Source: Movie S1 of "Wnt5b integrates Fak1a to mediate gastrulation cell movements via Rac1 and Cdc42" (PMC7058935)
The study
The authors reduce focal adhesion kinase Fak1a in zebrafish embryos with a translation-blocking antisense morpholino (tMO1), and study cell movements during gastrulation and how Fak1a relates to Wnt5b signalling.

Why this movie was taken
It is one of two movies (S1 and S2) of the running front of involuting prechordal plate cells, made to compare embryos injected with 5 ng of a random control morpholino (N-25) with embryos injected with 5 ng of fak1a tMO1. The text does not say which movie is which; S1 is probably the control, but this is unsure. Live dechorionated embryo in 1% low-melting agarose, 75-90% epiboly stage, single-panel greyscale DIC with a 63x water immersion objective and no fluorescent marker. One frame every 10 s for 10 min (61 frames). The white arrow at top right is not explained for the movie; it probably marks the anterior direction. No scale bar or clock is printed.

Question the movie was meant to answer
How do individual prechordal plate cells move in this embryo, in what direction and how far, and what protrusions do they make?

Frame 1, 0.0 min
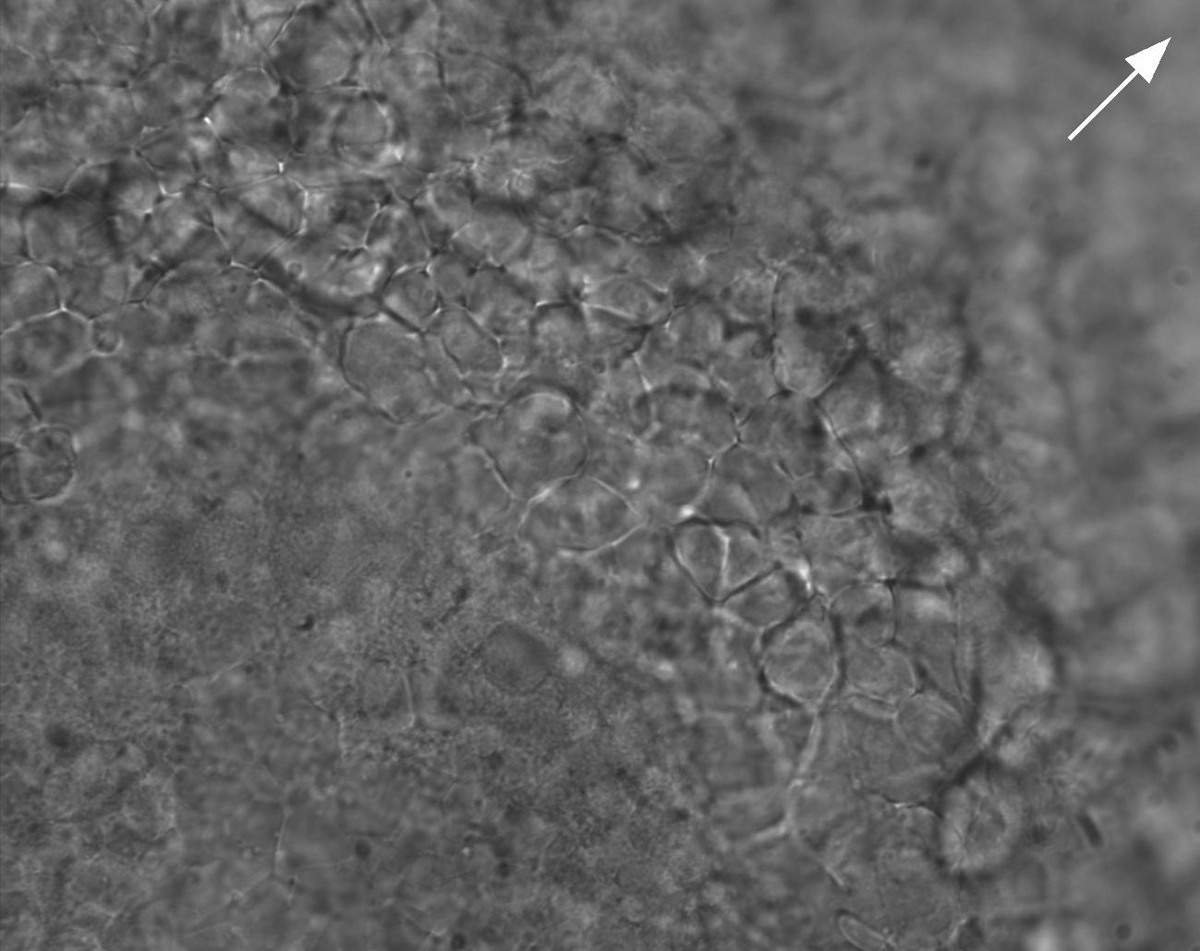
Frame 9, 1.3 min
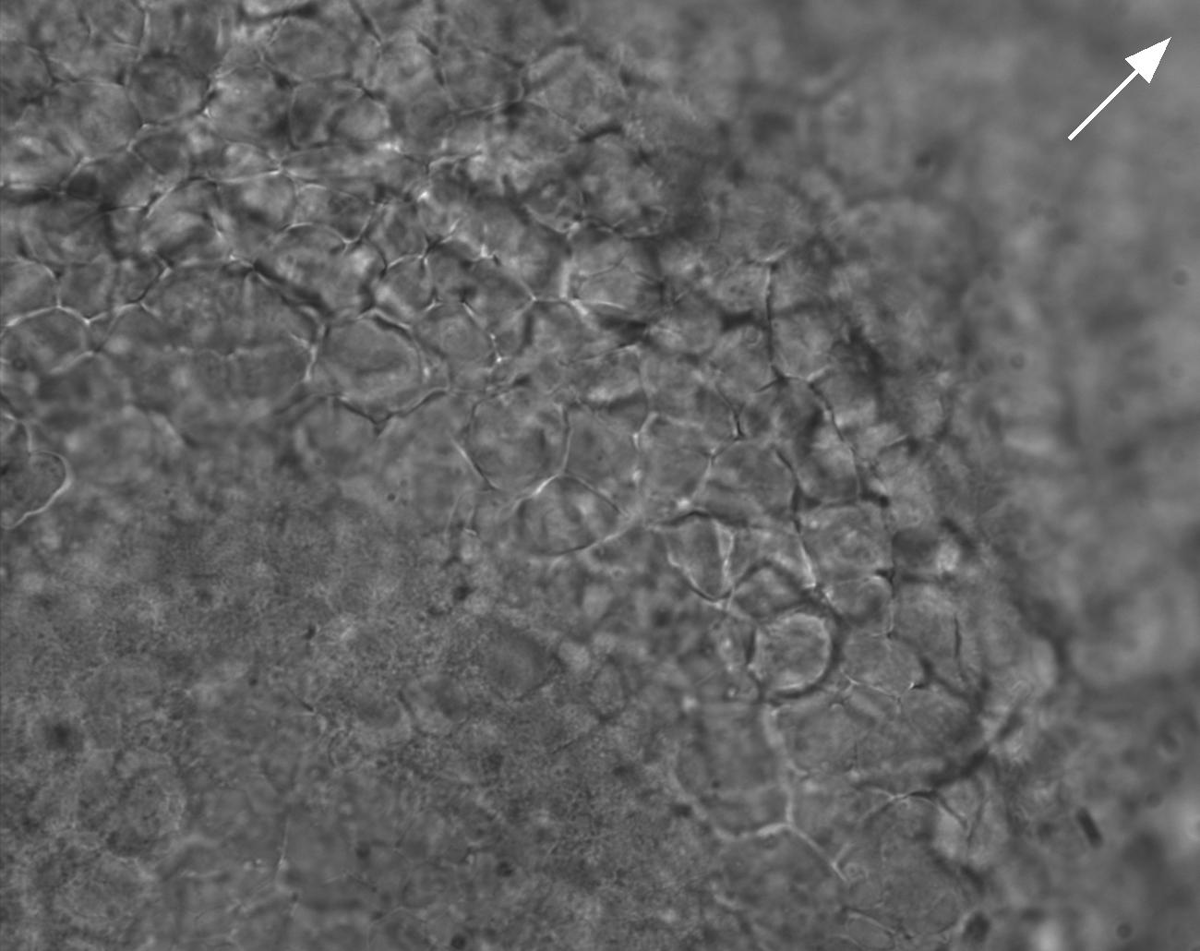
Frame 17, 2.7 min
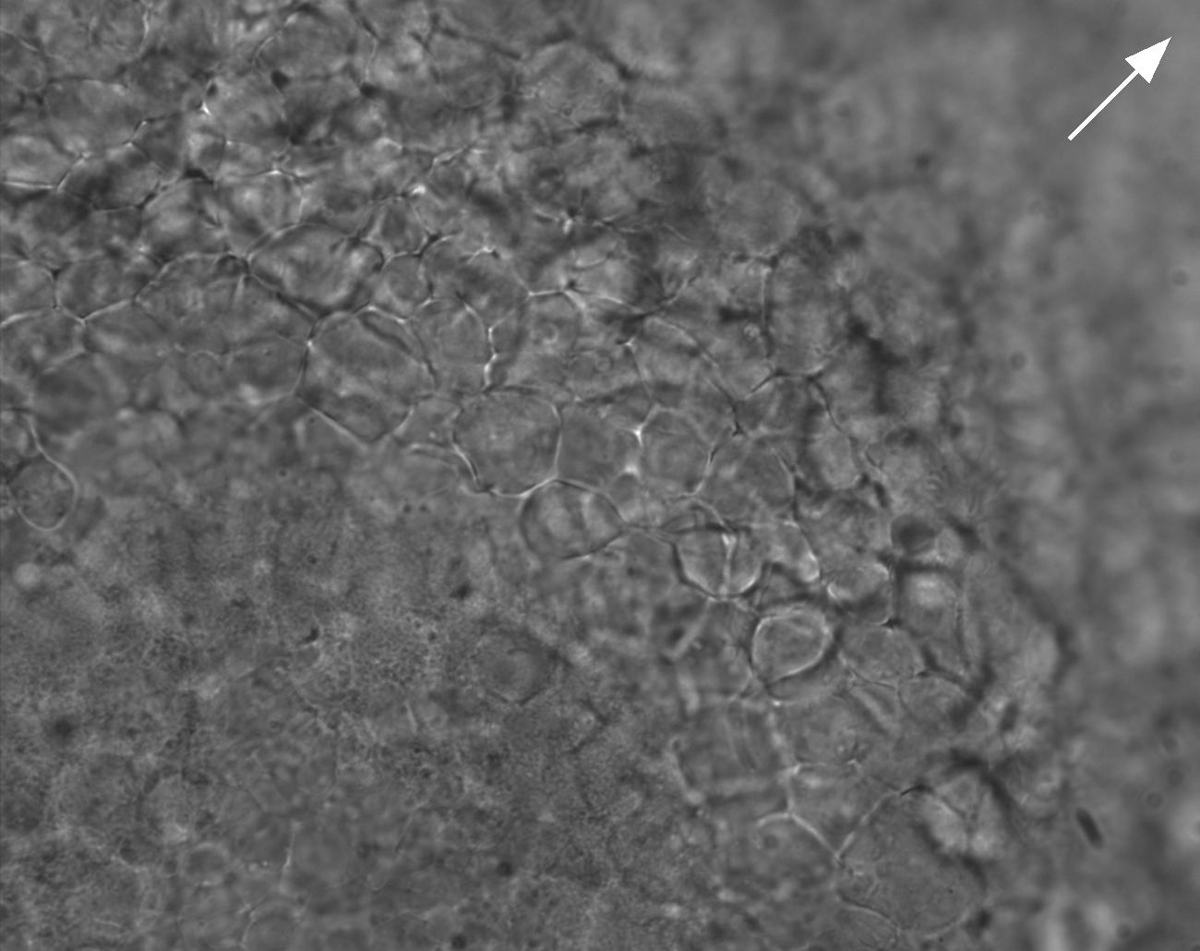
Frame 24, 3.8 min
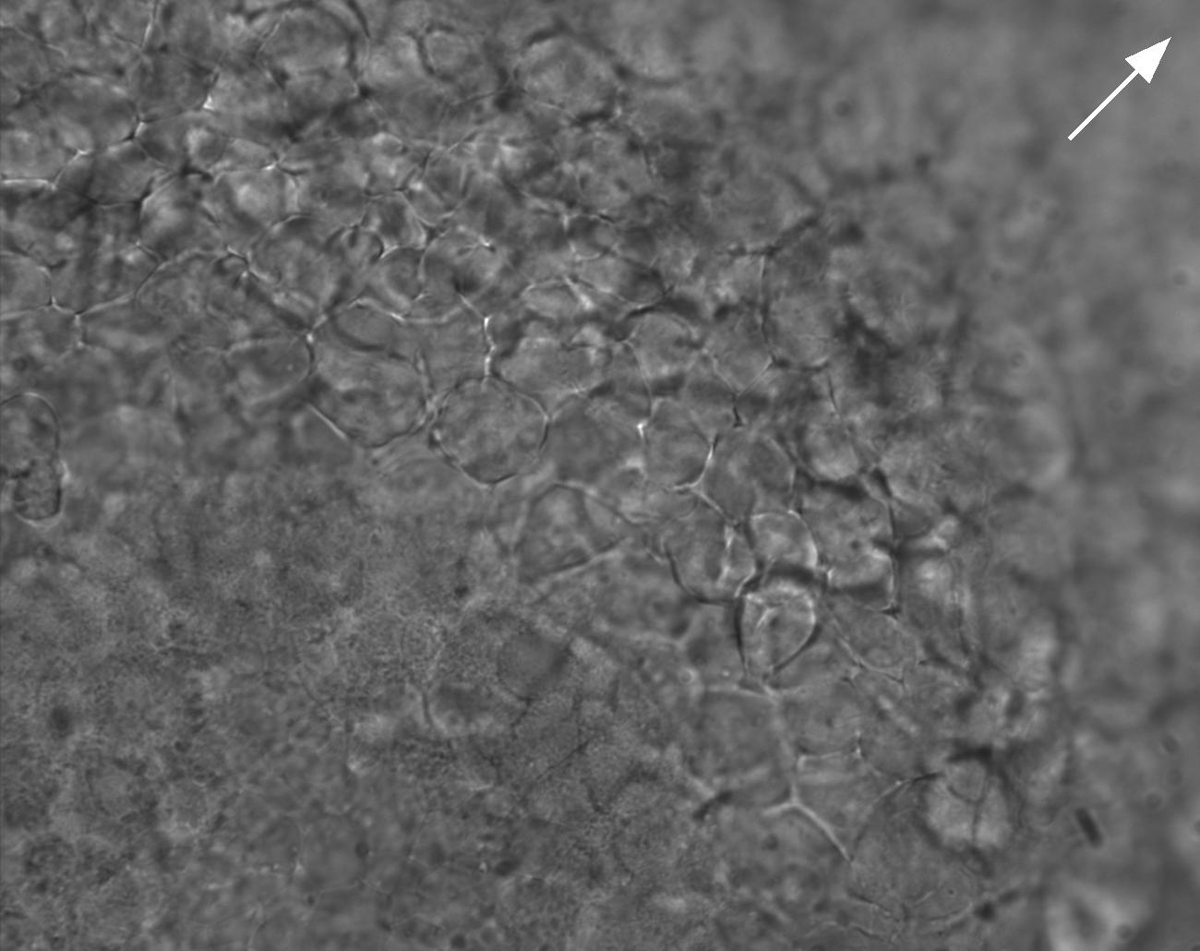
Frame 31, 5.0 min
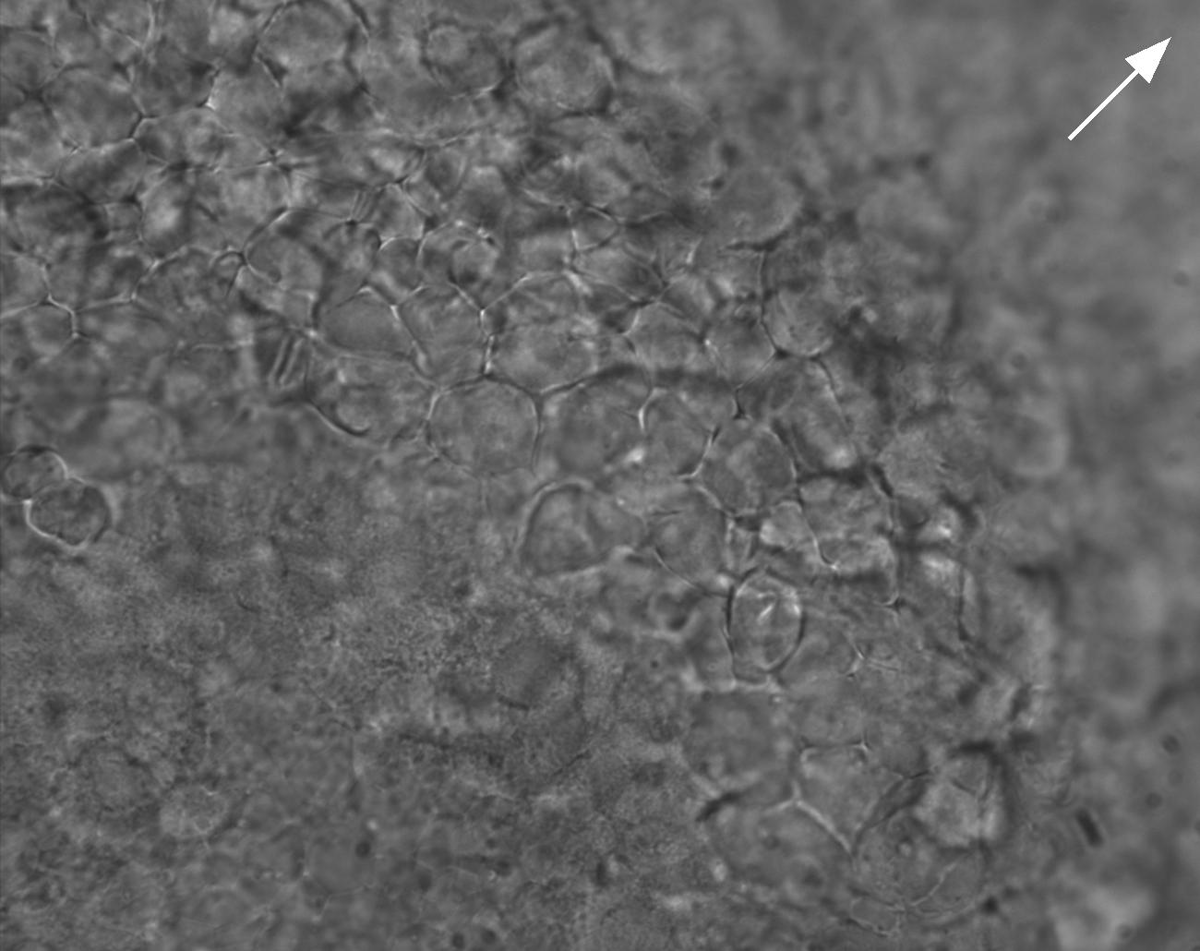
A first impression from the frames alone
Yolk surface and mesendoderm appear to slide in opposite directions. Seen and recorded in the notes, at moderate confidence: the faint disc drifts the opposite way across the arrow from the band, so stage drift alone cannot explain both. Inference: the yolk surface may recoil under cell traction, or yolk cytoplasm may flow on its own while cells grip it weakly. Weak grip is what reduced integrin-linked adhesion could cause, but the treatment here is unknown. Whole-embryo rotation combined with layers at different depths is the main alternative.

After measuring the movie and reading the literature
Yolk-side granules and cell band move differently
In one 10-minute movie of one zebrafish gastrula, the grainy yolk-side layer and the nearby band of cells drift about 130 degrees apart; stage drift cannot explain this, but a slow three-dimensional roll of the embryo fits as well as real sliding between layers, so recoil or weak grip cannot be read from it.

During zebrafish gastrulation cell sheets slide over the yolk, so different layers may move at different rates. The question is whether this movie shows such sliding, and whether it means recoil or weak grip.

The decisive test, labelled yolk nuclei and cells in 3D, cannot be run. The nearest substitute, a 3D rotation fit, came out partly against the finding: it fits the flow as well as sliding does (R2 0.78 against 0.73-0.75). I had not run it before the first submission, where I ranked it too low.

What is seen is solid. Across the arrow, 82 of 83 yolk-side patches and 16 of 16 around the disc go one way; 84 of 84 upper-band patches go the other. Along the arrow they are not opposed: 70 of 83 and 82 of 84 move forward. So "opposite directions" holds for one component only; the mean vectors differ by about 134 degrees. The motion is steady in both halves, and contrast is stable. These are overlapping patches in one embryo, not independent cells.

Stage drift moves everything equally and cannot do this. In-plane rotation explains only 54-55% of the variance, while a synthetic rigid movie gives 99.6%. A roll in depth is harder to dismiss. If both textures lie in a thin plane, as their common focus suggests, the roll would be 40-90 degrees in 10 min, which is implausible; with larger depth differences 6-18 degrees suffices. Depth and pixel size are unknown. Smooth deformation is also open, since a gradient exists inside the yolk area.

The context was wrong. S1, turned 180 degrees, matches by eye the lateral fak1a tMO1 panel of Fig. 5a, and S2 matches the prechordal control. File numbers do not follow the text. S1 is therefore probably a morphant side view, and its arrow conflicts with the figure.

Opposed motion repeats in 0 of 3 testable movies. S8, the other probable morphant, shows a smaller difference of about 3 px/min; S7, the probable lateral control, shows none. That cannot separate a Fak1a effect from embryo-to-embryo variation.

Figures 3, 5 and 6 were viewed; the paper measures cells and fixed yolk nuclei, not yolk motion. The nearest opened paper describes yolk actomyosin flow against epiboly. I put real layer sliding at about 50%, its cause untested; recoil or weak grip is not shown.

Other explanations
1) Slow 3D roll of the whole embryo: fits as well as slip (R2 0.78 against 0.73-0.75; the rotation model has more free shape parameters). Needs 6-18 degrees in 10 min if the features span a large depth, 40-90 if they share a thin plane. Not excluded; 25%. My first submission put this at 10% without a fit. 2) Embryo settling or smooth deformation in agarose: affine R2 0.68, gradient inside the yolk area; not excluded; 15%. 3) Traction recoil or weak grip through loss of Fak1a: no force or adhesion marker; motion along the arrow is not opposed; <5%. 4) Stage drift or in-plane rotation alone: rejected, R2 0.54-0.55 against 0.996 for the synthetic control; <3%. 5) Tracking noise or dust: rejected, signs hold at three NCC cuts, kymographs and disc agree; <2%.

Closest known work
Nearest opened: PMC12912265, animally directed yolk-cell actomyosin flow against the direction of epiboly. Same: yolk cell layer moving otherwise than the blastoderm. Differs: labelled actin at the external YSL, not unlabelled granules beside hypoblast cells. Left as new: only one unlabelled DIC example of yolk-side granules and cells drifting apart across the arrow, with rotation not excluded. PMC12227548 (opened): opposing flows and friction between mesendoderm and neuroectoderm; other tissue pair. PMC5679751 (opened): lateral mesoderm keeps moving vegetally and dorsally when animal-directed migration fails; no yolk layer. PMC8585776: abstract only. PMC5635970 (Smutny 2017): tried, not available. Papers on internal yolk nuclei moving with mesendoderm (D'Amico and Cooper; Carvalho) are recalled leads, not found in searches 30, 31, 39.

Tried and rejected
Rejected: single in-plane rigid motion; opposition along the arrow; focus drift; control-prechordal identity of S1. Tried and NOT rejected: 3D rotation on a spherical cap, with and without a layer depth offset; affine deformation. Abandoned: micrometre calibration (the 400 um bar in Fig. 5 is implausible for a 63x field). Withdrawn: my earlier statement that a 3D roll would need several degrees per minute in general; that holds only for a thin depth range.

